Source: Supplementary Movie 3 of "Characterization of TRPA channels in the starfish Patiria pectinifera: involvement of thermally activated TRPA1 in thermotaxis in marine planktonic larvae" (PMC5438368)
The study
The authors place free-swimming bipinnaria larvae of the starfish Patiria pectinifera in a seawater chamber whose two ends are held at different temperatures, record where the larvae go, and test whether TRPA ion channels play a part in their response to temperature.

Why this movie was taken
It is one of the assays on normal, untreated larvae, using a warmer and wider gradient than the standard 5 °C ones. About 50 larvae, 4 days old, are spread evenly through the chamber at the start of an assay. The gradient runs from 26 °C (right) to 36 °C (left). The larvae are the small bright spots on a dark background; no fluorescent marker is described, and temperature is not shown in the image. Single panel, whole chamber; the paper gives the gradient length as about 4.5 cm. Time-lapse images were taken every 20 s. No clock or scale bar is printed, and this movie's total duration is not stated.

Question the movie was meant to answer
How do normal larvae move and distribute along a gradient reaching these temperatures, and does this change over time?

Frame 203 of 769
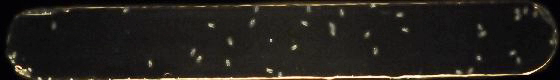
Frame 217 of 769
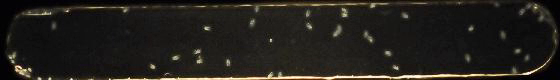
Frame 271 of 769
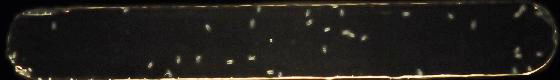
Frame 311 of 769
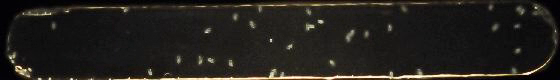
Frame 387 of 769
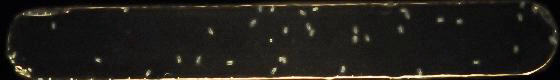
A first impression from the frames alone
Larvae turn about a fixed place for many minutes, so stalled need not mean ciliary arrest. Seen: several warm larvae keep their place while their heading changes, and others keep both place and heading. Inference: turning without travel suggests cilia still beat, with the body tethered to a surface, hovering, or producing unbalanced thrust. Known: starfish larvae can alter ciliary beat patterns along the bands and trade swimming against feeding currents. Warm larvae may therefore have entered a feeding-like or hovering state instead of failing. Turning and fixed animals may be two different states, or two stages of one decline.

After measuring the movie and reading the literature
Stalled warm starfish larvae still turn in place
All six starfish larvae followed while parked at about 31-33.5 °C in this one movie turned on the spot at some time, three of them fast and three slowly or in spells, but parked, turning larvae also occur in four of five cooler movies, so this is not shown to be a heat-induced feeding or hovering state.

What decides the mechanism could not be tested: ciliary beat, self-made flow, contact with a surface, and recovery in cool water. The observation itself holds. The movie is 180 images, about one hour. After frame 173 I followed six larvae parked at about 31.5-33.5 °C, and all six changed heading at some time: three fast, three slowly or in spells. One of the fast ones sits beside the wall, and another was judged mainly by eye because a speck spoils its numbers.

The clearest larva, at 31.5 °C, stays put all hour: nearly frozen from about minute 5 to minute 20, then turning fast, then quiet, then turning again. It is the only one of six with a clear cycle. In contrast, one larva-shaped body at 35.2 °C holds its heading for 46 minutes and shrinks, as a dead larva might. So, for these six, being parked did not mean being motionless. That cilia were beating is inferred.

The claim of a feeding-like or hovering state brought on by heat is not supported. Parked, turning larvae were found in four of five cooler movies, including the constant 20 °C control; the fifth had none. Being held at one point is the simplest account, at about 60%. Two of four measurable warm larvae, and two cooler ones, swing about a point along their own axis, as a body held near one end would; one warm larva was weak on this test and the 31.5 °C larva went the other way. One of the six pivots on a speck that was there before it came.

Other results also cut against a tidy reading. At frame 173 free larvae jump together while stuck debris barely moves, and two parked larvae turn more afterwards, so a bump may have restarted them. One pair of neighbours turned with a signed correlation of 0.26; the other three pairs gave 0.06-0.15. Larvae sit nearly still at 20 °C too, and I ran no formal test that slow turning is commoner in warmth.

The source paper reports pausing near 33 °C and death above it, with opacity and dye entry, and its Fig. 2A does not plot this gradient. Left as new is the heading behaviour of the parked larvae. Related larvae can redirect ciliary strokes and turn, so pivoting by a live held larva is expected; in adult sea urchins small movements overestimate survival, so turning should not be read as health. A side view, high-speed imaging of cilia and timed return to cool water with dye exclusion would settle it.

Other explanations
1. Heat-induced feeding-like or hovering state (about 8%). For: starfish larvae can change ciliary stroke direction between swimming and feeding (PMC7017327). Against: the same holding at constant 20 °C. Ordinary hovering or feeding unrelated to heat is not excluded (about 12%).
2. Decline or sublethal heat impairment as the main cause (about 15%). For: 3 of 6 warm larvae turn slowly for long spells; the paper reports stopping and death near 33 °C. Against: x253 speeds up late and x147 turns throughout at 33.4 °C; still or slow larvae also sit at 20 °C (Movie 2 x392,y13; x495,y13; x255,y14). No formal warm-versus-cool test of slow turning was run.
3. Water movement or a bump turning passive bodies (about 5%). For: the jump at frame 173, more turning after it in two larvae, and r = 0.26 for one pair. Against: the other pairs r 0.06-0.15; the unturned body at 35.2 °C, though it is one body elsewhere in the chamber and may be stuck; x253 restarts some 12 min after the jump; the paper calls convection negligible.
4. Different larvae passing one spot. Rejected for the main cases: a body in every image.

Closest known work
Nearest: PMC5438368 (opened; the source). Same movie and the same pausing near 33 °C, with death above. Left as new: the heading changes of held larvae and the quiet-then-turning cycle in one of them.
PMC7017327 (opened): review; Patiria miniata bipinnaria cilia change stroke direction between swimming and feeding (citing Gilpin 2017, not opened); also tabulates Pisaster bipinnaria as having no reversals. No heat or place-holding.
PMC6417731 (opened): asteroid larvae turn by muscle or ciliary currents; brachiolariae rotate on axis while suspended; bipinnariae turn by dorsal bending. No heat stalling in the passages read.
PMC4983579 (opened): sea urchin heat tolerance; in adults small movements overestimate later survival.
PMC3867405, PMC8578555: search listings only.

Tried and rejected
A first detection run gave no output and was replaced. Small-circle swimming was rejected for the four larvae with a clear along-axis offset, not for x253, whose offset is sideways at small radius. Fixed and turning as two separate classes was rejected on x253, with x228 and x178 weaker. Raw automatic holder counts include debris (main x271, Movie 2 x136, Movie 4 x90), so only turning holders were compared. Searches for tethered larvae, chiral crystals and heat-stalled larvae found no closer match.

